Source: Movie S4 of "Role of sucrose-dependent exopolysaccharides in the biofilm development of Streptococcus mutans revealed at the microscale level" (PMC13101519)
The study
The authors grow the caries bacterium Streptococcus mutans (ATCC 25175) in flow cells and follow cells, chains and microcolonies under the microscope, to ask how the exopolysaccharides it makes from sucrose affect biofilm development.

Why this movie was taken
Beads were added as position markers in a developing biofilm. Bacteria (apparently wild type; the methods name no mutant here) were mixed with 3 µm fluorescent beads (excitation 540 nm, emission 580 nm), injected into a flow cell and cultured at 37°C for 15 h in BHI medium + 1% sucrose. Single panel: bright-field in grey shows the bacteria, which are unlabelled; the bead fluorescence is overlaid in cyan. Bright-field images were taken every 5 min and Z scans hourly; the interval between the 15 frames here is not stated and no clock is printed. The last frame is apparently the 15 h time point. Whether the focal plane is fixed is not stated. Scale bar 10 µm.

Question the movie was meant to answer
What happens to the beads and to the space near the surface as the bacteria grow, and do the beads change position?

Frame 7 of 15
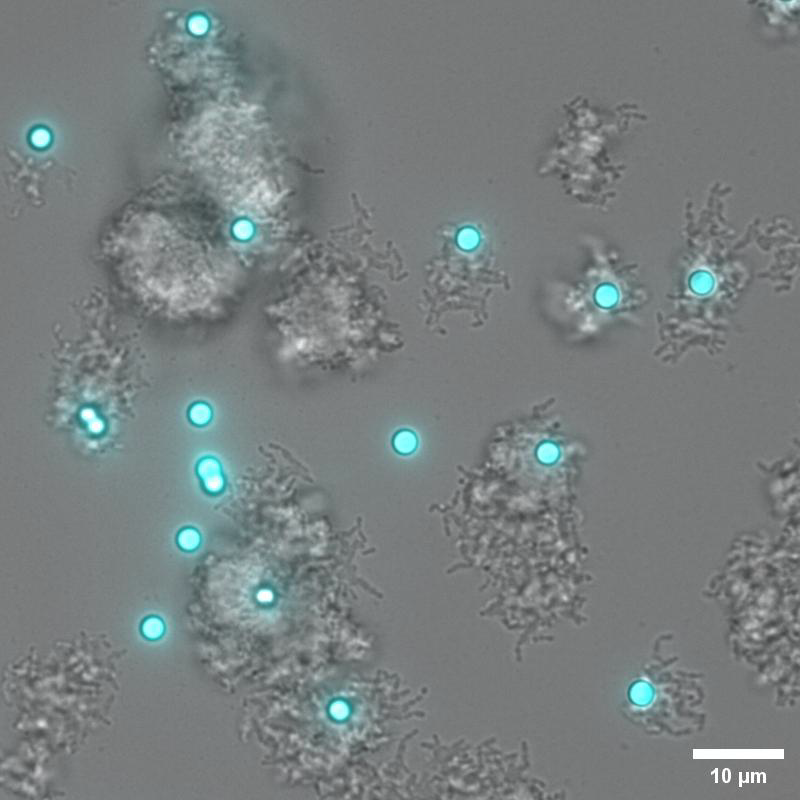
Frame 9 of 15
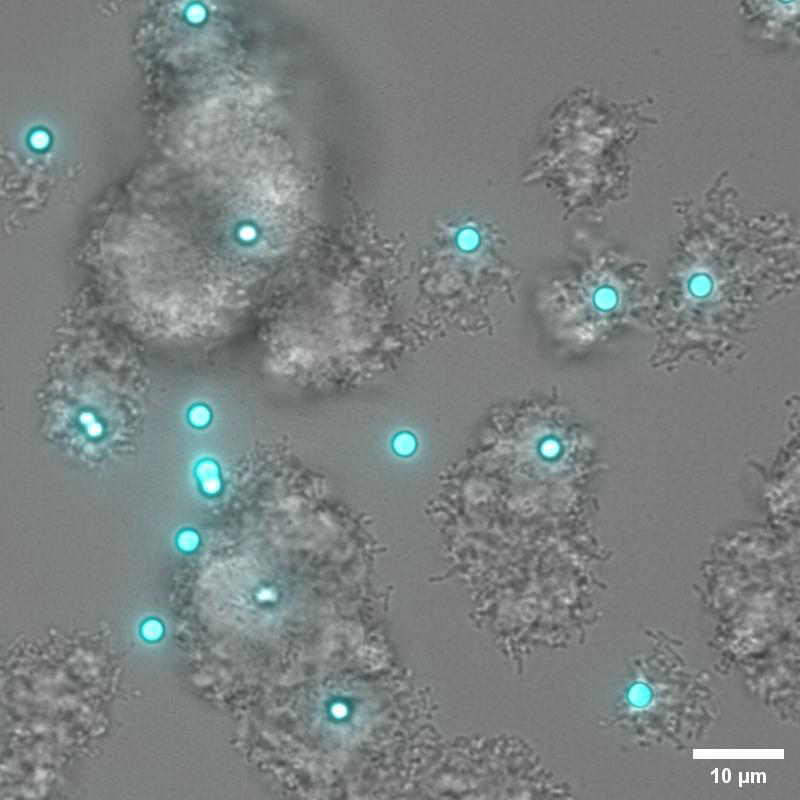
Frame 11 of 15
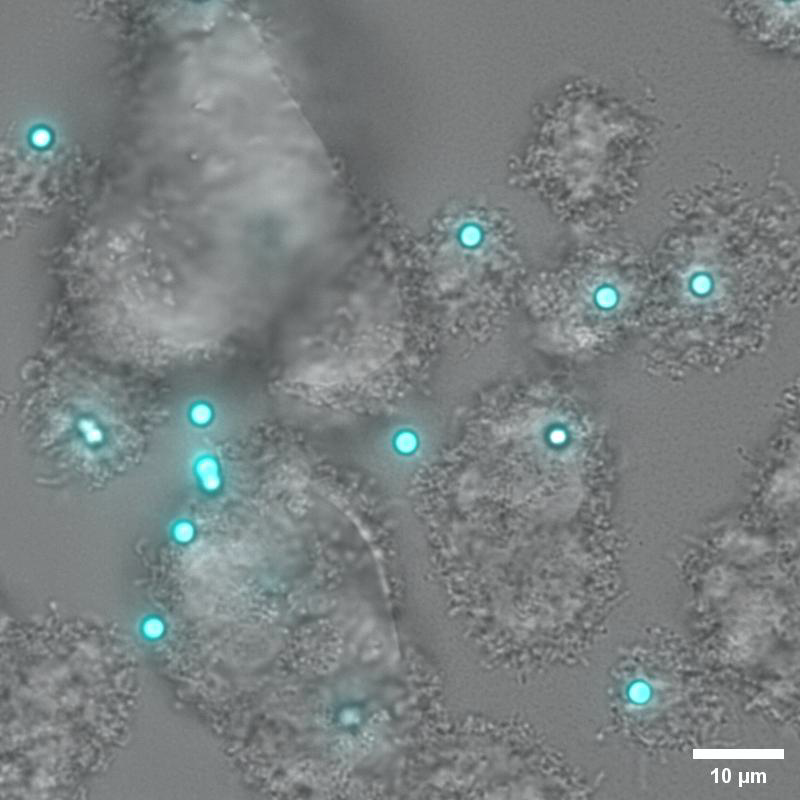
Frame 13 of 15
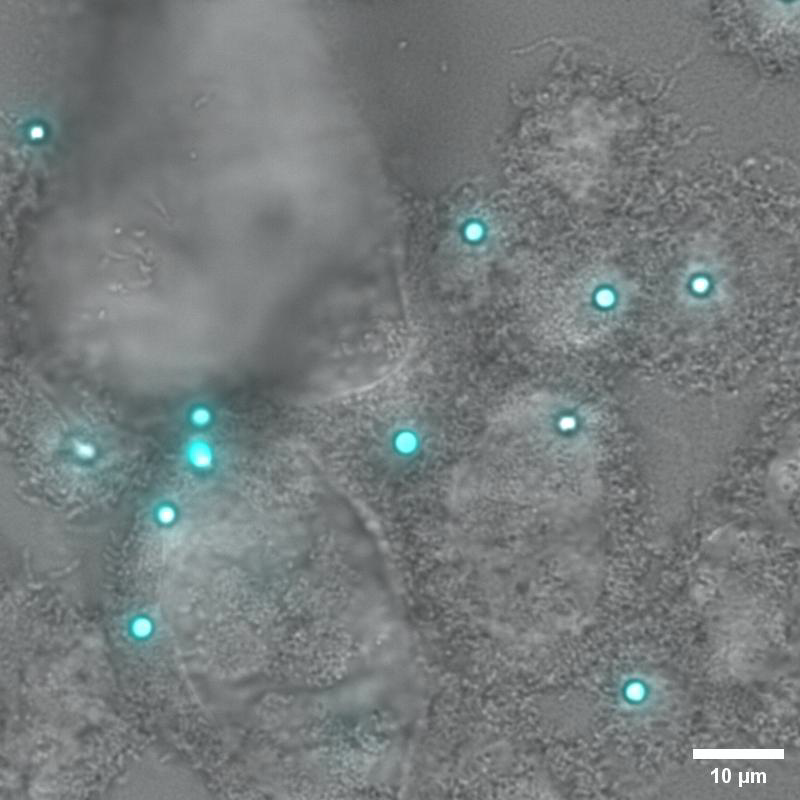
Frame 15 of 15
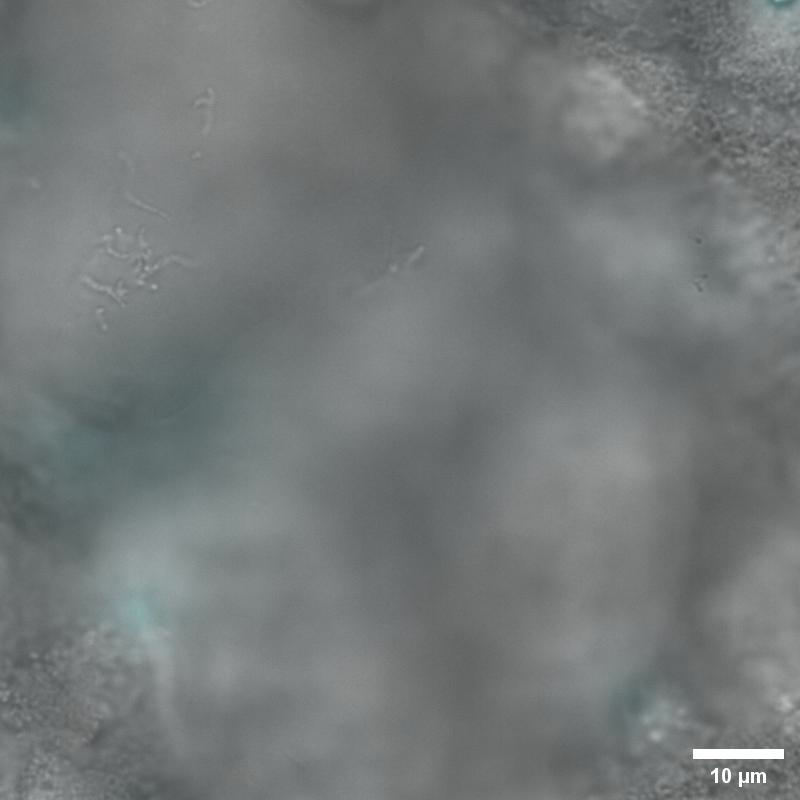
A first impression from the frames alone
Sharp, smooth boundaries advance across fused colonies like a detachment front. Seen: a thin bright line runs almost straight along the largest aggregate's right side in frames 11-12, shifts outward, and by frames 12-14 an arc continues beneath the neighbouring colony. Separate lines flank the lower colony on one side first and later on the other. The lines are much smoother than the ragged colony edges. Inference: they mark the contact line between lifted and attached biofilm, and crossing a former colony boundary implies fused colonies behave as one sheet. Near-straight stretches suggest a taut sheet. Several starting sites that later merge suggest blisters that coalesce.

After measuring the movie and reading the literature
Smooth lines mark biofilm peeling off glass
Thin smooth lines beneath growing clumps of tooth-decay bacteria are most likely the edges of liquid-filled gaps where the clumps have lifted off the glass, a structure the source paper already describes without tracking its edge.

As these colonies thicken they peel from the glass. From about frame 11, thin smooth lines appear near the glass where the edges had been ragged. All four named places show one by eye; a smooth-curve detector separates three of the four, in two hourly frames each (scores 0.61-0.73 against null maxima of 0.46-0.51). The left flank line and the frame 10 onset fail it, since the detector gives equal excesses where no line is seen. Advance is weaker than the title suggests: 2.5 um in one hour for the largest aggregate, 0.55 um for the lower colony and 0.1 um for the neighbour.

The final z scan shows what such lines bound at 15 h. Frame 15 matches its lowest slices, and reslices show a cell-free cavity with rims near the glass and a roof about 19-31 um up. The left-flank line can be followed to that cavity's edge. A bead on bare glass stays sharp to frame 13, so focus drift is not the cause. This supports a boundary between lifted and attached biofilm, but no z stack covers hours 11-13, so for the other lines it is inference.

Two parts of the first reading weaken. The largest aggregate's straight margin has bare glass outside it, so the one line that clearly advances is a free edge or overhang, not a contact line with attached biofilm. And the merged mass keeps its seams: the roof there is higher than under three of three colony centres by one measure, two of three by another, and outlines stay sharp at z33-34. Tautness, cause and joining of voids are untested.

The paper already owns the central fact. It reports that buckling lifts colonies and leaves liquid regions, outlines one in Fig 4a, shows the EPS-lined wall in Fig 4b and uses this field in Fig S8. Growing, merging delamination blisters are known in P. aeruginosa (PMC9208754) and V. cholerae (PMC6453567).

One lead remains. The paper says beads stay on the surface until colonies collide. Three of eight tracked beads begin to defocus at frame 8, with about 6 um of open medium between the lower and right colonies, and Fig S8b has some beads raised at 8 h. But four of eight stay in focus until frames 11-14, one gives no onset, the lower colony had already met a southern cluster, and cells growing under a bead would look the same. The authors' five-minute images and hourly z stacks could decide it.

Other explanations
1. Optical edge of an overhanging mound: about 12% as the explanation of the interior lines, and the likely one for the largest aggregate's margin (1 of 4). Against it elsewhere: sharp attached cells outside the line and a cavity at 15 h.
2. Gas bubble rim: <2%. Chains are suspended inside and the paper reports diffusive cells.
3. Focus drift: <2% through f13 (glass bead); by f14 that bead also blurs, so f14-15 rest on the z scan.
4. EPS skin without detachment: a few per cent; EPS lines the wall in Fig 4b, but around a void.
5. Cause (buckling by growth pressure, swelling, fluid pressure): untested here; buckling is the paper's reading.

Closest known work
PMC13101519 (source, opened): same movie, same lift-off and liquid regions; edge motion not measured.
PMC9208754 (nearest other paper, opened, passages): P. aeruginosa under flow; growth-driven buckling-delamination from small blisters to matrix-walled hollow channels that merge, with interface-crack theory. Differs in organism, confluent film, PDMS.
PMC6453567 (opened, passages): V. cholerae on agar; delaminated blisters, neighbours merge, and a blister at the collision of two biofilms. Differs in millimetre scale and air interface.
PMC7070081 (opened, passages): S. mutans microcolonies merge and grow as one; no lift-off in passages read.
Left as new: only a measured edge position over one or two hours, and a weak lead on timing before contact.

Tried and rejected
Ridge-following tracer: equally strong on ragged texture, so replaced by a parabola detector with nulls, itself with false excesses up to 0.06. Whole-slice low-texture area: uninformative. Gap values after f12: meaningless because of blur. Bead tracks after loss of focus, and the right-colony track in f1-3 (tracker started off the bead): not used. 'One sheet': not supported. 'Taut sheet': not tested. Blister coalescence: endpoint is one continuous cavity, but the joining is not seen in hourly frames.

